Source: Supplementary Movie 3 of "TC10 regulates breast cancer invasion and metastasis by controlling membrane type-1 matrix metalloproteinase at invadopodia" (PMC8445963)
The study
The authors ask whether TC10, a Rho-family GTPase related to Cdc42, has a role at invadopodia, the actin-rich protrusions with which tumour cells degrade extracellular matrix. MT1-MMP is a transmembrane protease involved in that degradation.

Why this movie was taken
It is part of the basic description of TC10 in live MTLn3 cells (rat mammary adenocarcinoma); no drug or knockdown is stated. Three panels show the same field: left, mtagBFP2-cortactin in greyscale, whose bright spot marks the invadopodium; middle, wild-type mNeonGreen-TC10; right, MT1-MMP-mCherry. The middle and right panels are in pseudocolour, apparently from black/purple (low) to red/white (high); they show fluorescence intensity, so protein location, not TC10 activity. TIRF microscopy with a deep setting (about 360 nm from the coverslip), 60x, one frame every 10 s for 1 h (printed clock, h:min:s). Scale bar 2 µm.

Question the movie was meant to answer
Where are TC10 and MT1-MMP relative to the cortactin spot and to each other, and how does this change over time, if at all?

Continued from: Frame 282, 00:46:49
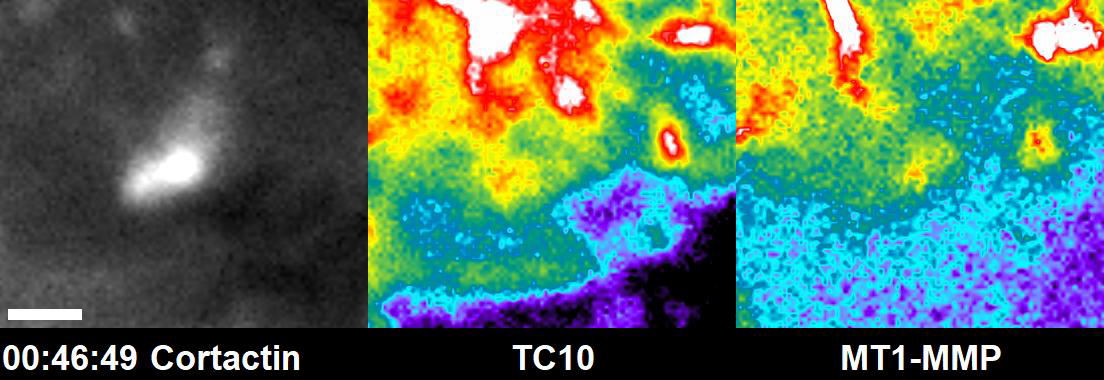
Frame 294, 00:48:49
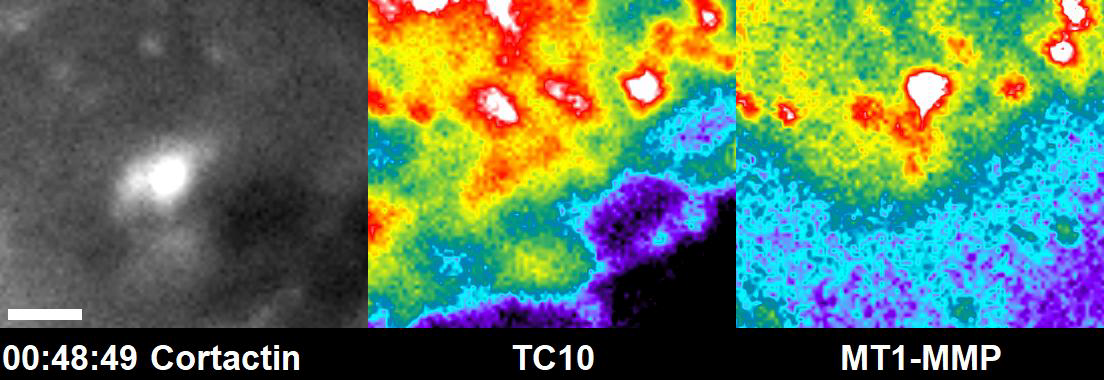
The cell re-establishes an MT1-MMP membrane route to the invadopodium, the first clear one since about 16–18 minutes. The streaked MT1-MMP body rounds up by 47:10 and shifts sideways, settling about 2.4 µm behind the core by 48:10. By 48:49 it extends a tail to the small MT1-MMP focus, suggesting an endosomal tubule or a row of carriers; fusion isn't resolved.

TC10 strengthens over the core and its short lobe from 48:10, before the tail is clear, and spreads back toward the endosomes. It only partly overlaps the MT1-MMP body, while two flanking bodies are TC10-rich with less MT1-MMP, so cargo proportions differ between compartments.

Cortactin's long arm is mostly gone by 47:10, so the new link forms without it. A diffuse cortactin cloud then appears marginward of the core, overlapping a TC10 patch without matching MT1-MMP, probably a ruffle. The inward-moving shared carrier vanishes by 47:30, by fusion or departure, and the TC10-poor pocket darkens, as if thin membrane were lifting.

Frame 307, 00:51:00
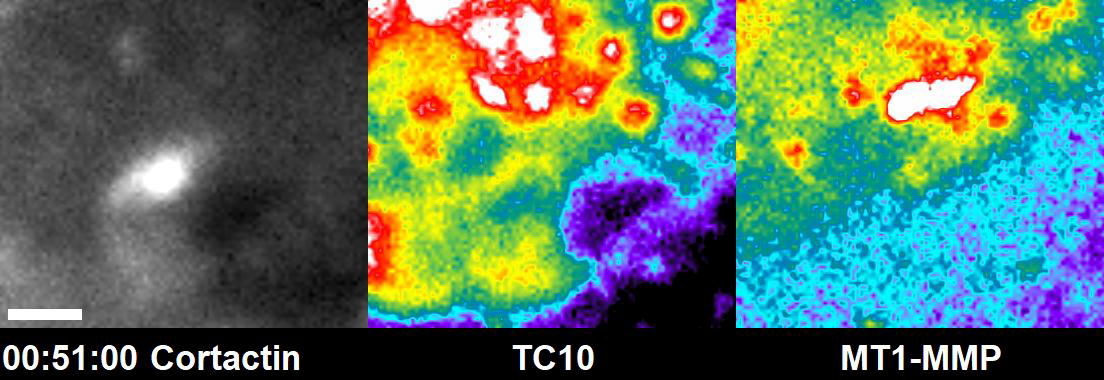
The cell drops the MT1-MMP link to the invadopodium almost as soon as it forms: the tail still points at the core at 49:10 but is gone by 49:30, leaving a small, dim focus. The MT1-MMP body stays about 2.3 µm behind and stretches sideways by 51:00 rather than toward the core. A brief tubule retracting, or a passing row of carriers, would explain this; the lack of a lasting rise at the core gives no evidence of a large transfer.

TC10 weakens there over the same 40 s, then holds as a thin band along the cortactin core and its lobe, probably on actin-rich membrane. TC10 bodies gather near the MT1-MMP compartment but overlap it only partly, while one carrier keeps both proteins throughout.

Cortactin's marginward cloud spreads into a fan from the lobe by 50:20, overlapping a strengthening TC10 patch without matching MT1-MMP, which supports a ruffle. The dim TC10 strand outside the pocket breaks, then re-forms as thin membrane rearranges.

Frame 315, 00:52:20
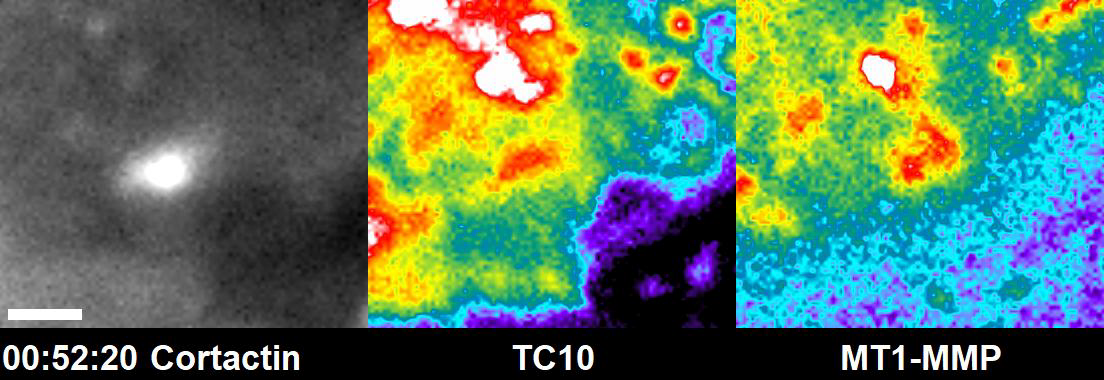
The cell now brings a separate piece of MT1-MMP membrane up to the invadopodium. The sideways-stretched MT1-MMP body rounds up by 51:30 while an arm extends from it. By 51:39 the arm's end is a distinct patch just over 1 µm from the core, and by 52:20 this is hook-shaped with one end at the core. The parent body draws back to nearly 3 µm, suggesting an endosome that split, although fusion at the core isn't resolved.

TC10 rises beside and over the core in step with this, both proteins climbing steadily from about 51:20 to 52:20, so neither clearly leads. They could arrive on the same membrane, or the local membrane could be moving closer to the substrate. The two overlap partly there, and the parent body now overlaps a large TC10-rich compartment.

Cortactin's marginward fan and the TC10 patch on it fade together, fitting a collapsing ruffle; the core persists. Elsewhere, an elongated carrier holding both proteins gives way to two TC10 spots, only one clearly containing MT1-MMP. Outside the margin, the TC10 strand withdraws, leaving isolated islands, probably still-attached remnants of retracting thin membrane.

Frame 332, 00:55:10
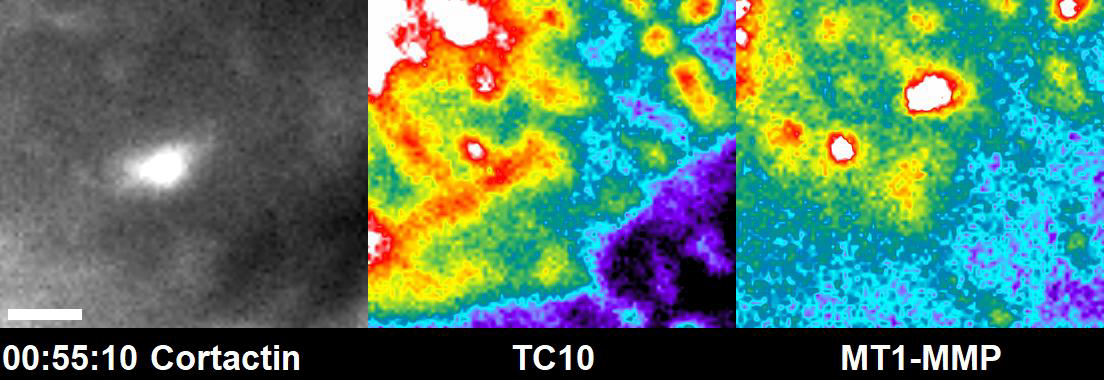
The invadopodium first gains more MT1-MMP and TC10 together, then loses much of the MT1-MMP. The hook condenses into a patch beside and overlapping the core by 52:50, and both proteins peak there at 53:40–53:50: TC10 at its highest so far, MT1-MMP at its highest since 8:40. MT1-MMP falls from about 54:10 and is much weaker by 55:10, while cortactin stays in place. Endocytosis, spreading in the membrane or departure from the TIRF field could explain this; a joint rise and fall could also reflect membrane moving nearer the substrate and away. TC10 weakens less and keeps a band linking the core to the side domain, without matching MT1-MMP.

The parent MT1-MMP body enlarges and shifts about 1.5 µm sideways, leaving the TC10-rich compartment it overlapped; the two probably only touched or partly mixed. Two smaller MT1-MMP bodies collect beside the core: the farther carries TC10 at 53:40–54:10, while the nearer, about 1.6 µm away, clearly coincides with a TC10 spot by 55:10. Neither visibly connects to the core.

At the margin, membrane refills the notch. The outer TC10 islands move and faintly contain MT1-MMP, so mobile membrane bodies fit better than the fixed remnants I proposed.

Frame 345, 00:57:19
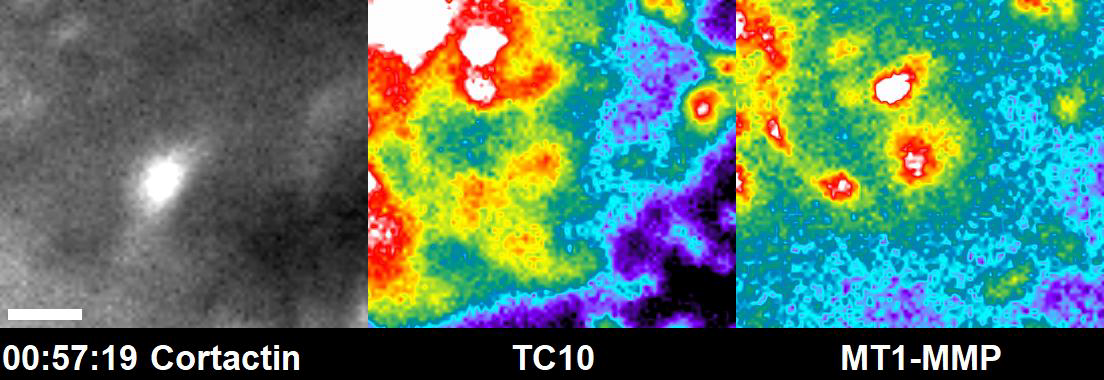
The cell appears to split another piece of MT1-MMP membrane off toward the invadopodium. The large MT1-MMP body extends an arm by 56:40. By 57:00 a distinct patch sits under 1 µm from the cortactin core, persisting to 57:19 while the parent body stays about 2.6 µm away. This repeats the 51:30–52:20 sequence and suggests endosomal fission, though fusion at the core isn't resolved.

TC10 loses its link to the side domain by 55:50 but stays over the core until about 57:00. It then weakens into lobes as the MT1-MMP patch arrives, one overlapping it, so TC10 is present beforehand without rising with the cargo. The nearer MT1-MMP body also loses its distinct TC10 spot.

Cortactin's core reorients, drifts under 0.5 µm and sends out a marginward tail by 57:00. TC10 rises partly along it without matching MT1-MMP, again favouring actin-rich membrane. At the margin, a thin TC10 process extends by 56:20, then shortens, probably as the edge protrudes and retracts.

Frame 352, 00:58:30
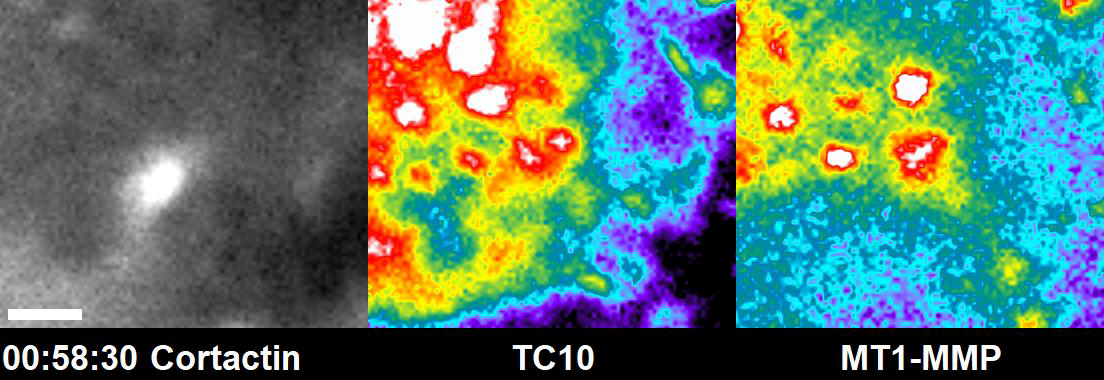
The cell parks the newly split MT1-MMP membrane beside the invadopodium rather than losing it at once. The patch persists about 1 µm or less from the cortactin core, its edge reaching toward it, while the parent body stays about 2.6 µm away. TC10 strengthens next to the core by 58:20, after this patch is established, then resolves by 58:30 into spots at the patch's sides while staying modest over the core. TC10 could be joining the arrived membrane or entering on separate carriers.

A small body 1.6 µm from the core regains a TC10 spot by 57:30, so its earlier loss was temporary. Both proteins stretch, round up and shift together, suggesting one endosome. Another shared body becomes clear about 3.5 µm away.

Cortactin's marginward tail lengthens faintly around 58:09, then shortens, without matching MT1-MMP. At the margin, the cell edge reaches a dim TC10 island containing MT1-MMP, suggesting mobile membrane there too.

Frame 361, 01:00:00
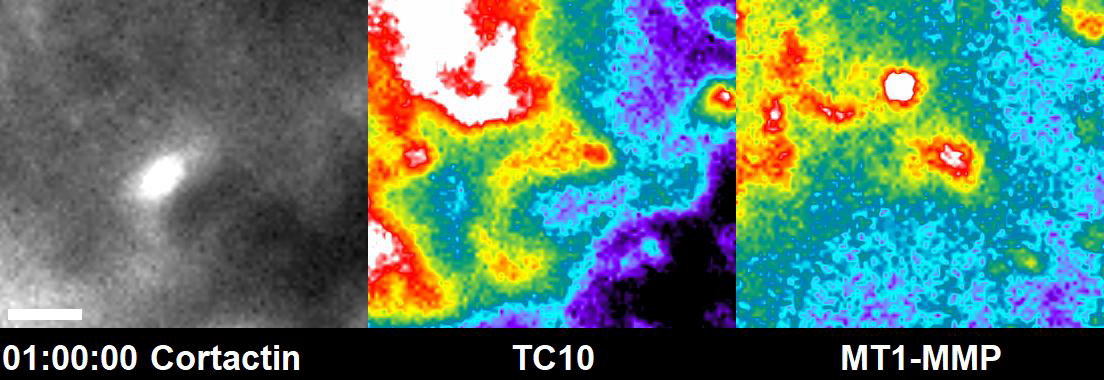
The cell moves MT1-MMP membrane past the invadopodium without visibly enriching the core. The parked patch dims and brightens again as it drifts from about 1.1 to 1.6 µm away, so the parking I described was brief. A smaller body carrying both proteins appears to skirt the core at about 1.2 µm, stretches by 59:00 and vanishes by 59:40, by fusion or departure from the TIRF field.

TC10's spots merge on the patch at 59:00, then thin into an arch from the patch past the core to the side domain, with a small TC10 spot still on the patch at the end. A cortactin tail follows its marginward arm. The enclosed TC10-poor pocket is also low in cortactin, so membrane lifting is likely. The nearby margin retracts, shedding a TC10 island that fades.

Over the hour, cortactin's core persists while TC10 and MT1-MMP repeatedly meet and separate beside it: TC10 mostly on surrounding membrane and endosomes, MT1-MMP in episodic carriers. Colocalisation is partial and transient, and doesn't establish that TC10 controls delivery.

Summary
The MTLn3 cell maintained one invadopodium for the whole hour. Its cortactin core drifted less than 1 µm, while its outline changed as tails, arms and fans formed and withdrew. Cortactin contrast appears to be reset in every frame, so its shape and position can be read but not its brightness over time. MT1-MMP came near the core in episodes. Streaks reached from the endosomal compartment around 1:40–2:50, 4:20–4:40, 11:10–12:20 and 48:49. A large body sat behind the core for most of 5:29–9:50, with a 10–20 s dip at 8:20, and again at 17:00–18:30. Pieces split off nearby at 51:30–52:20 and 56:40–57:19. Between about 20 and 47 min, MT1-MMP at the core stayed a small focus, although a carrier holding both proteins reached the core's edge and vanished at 33:10–33:20. The main MT1-MMP reservoir slid out of the imaged region by about 45 min. No gain lasted, which fits transient docking, delivery followed by endocytosis, or movement out of the TIRF field.

TC10 repeatedly formed patches, arms and arches over or beside the core, often along cortactin-positive membrane, and also filled endosome-like bodies and marginal membrane. The margin retracted and re-spread repeatedly, and was closer to the invadopodium at the end. Branched actin assembly and endosomal traffic probably underlie these changes, but fusion and proteolysis weren't visible.

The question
Partly answered. Both proteins occur at the cortactin site, but differently. MT1-MMP is usually a small focus at the core (0:00, 12:59), sometimes very dim (35:19, 51:00) and not enriched at 60:00, when its patch is about 1.6 µm away. TC10 is usually a broader, shifting domain over or beside the core: a curved band at 12:59, an overlapping patch at 35:19, an arch at 60:00. They overlap partially and transiently, including on some carriers, with no steady trend. Their levels at the core rise and fall partly together over minutes (correlation about 0.4, strongest with no delay), as in the joint rise from 51:20 to 53:50, but TC10 also accumulated without MT1-MMP at 20:49–21:39. Neither consistently leads. Membrane moving within the 360 nm TIRF field could produce some of this covariation. One untreated invadopodium cannot establish surface delivery, TC10 activity or cause.

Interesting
First, MT1-MMP bodies extended arms and appeared to shed pieces toward the core twice (51:30–52:20, 56:40–57:19), and a TC10-rich carrier with MT1-MMP ran into the core's edge and vanished within 10 s (33:10–33:20). Endosomal fission and carrier docking may supply invadopodia. Confidence is moderate for splitting and arrival, low for fusion. Faster imaging with pHluorin-tagged MT1-MMP, with and without TC10, WASH or exocyst depletion, would test it.

Second, TC10 often marked cortactin-positive extensions lacking MT1-MMP enrichment (10:40, 24:20, 50:20), though less closely at 38:59–42:10. TC10 may join actin-rich membrane, or folds may simply hold more membrane. Confidence is moderate for the association. Ratio imaging against a neutral membrane marker, plus Arp2/3 inhibition and a TC10 activity sensor, would separate these.

Third, TC10-rich endosomal membrane expanded by 60:00, while strong MT1-MMP shrank to a few bodies. Cargo may be sorted into separate compartments, but the main MT1-MMP reservoir left the field, and bleaching, display scaling, focus or overexpression could contribute. Confidence is low. Bleach-corrected imaging of whole cells with endogenously tagged proteins and Rab7, Rab11 and Rab4 markers would test it.

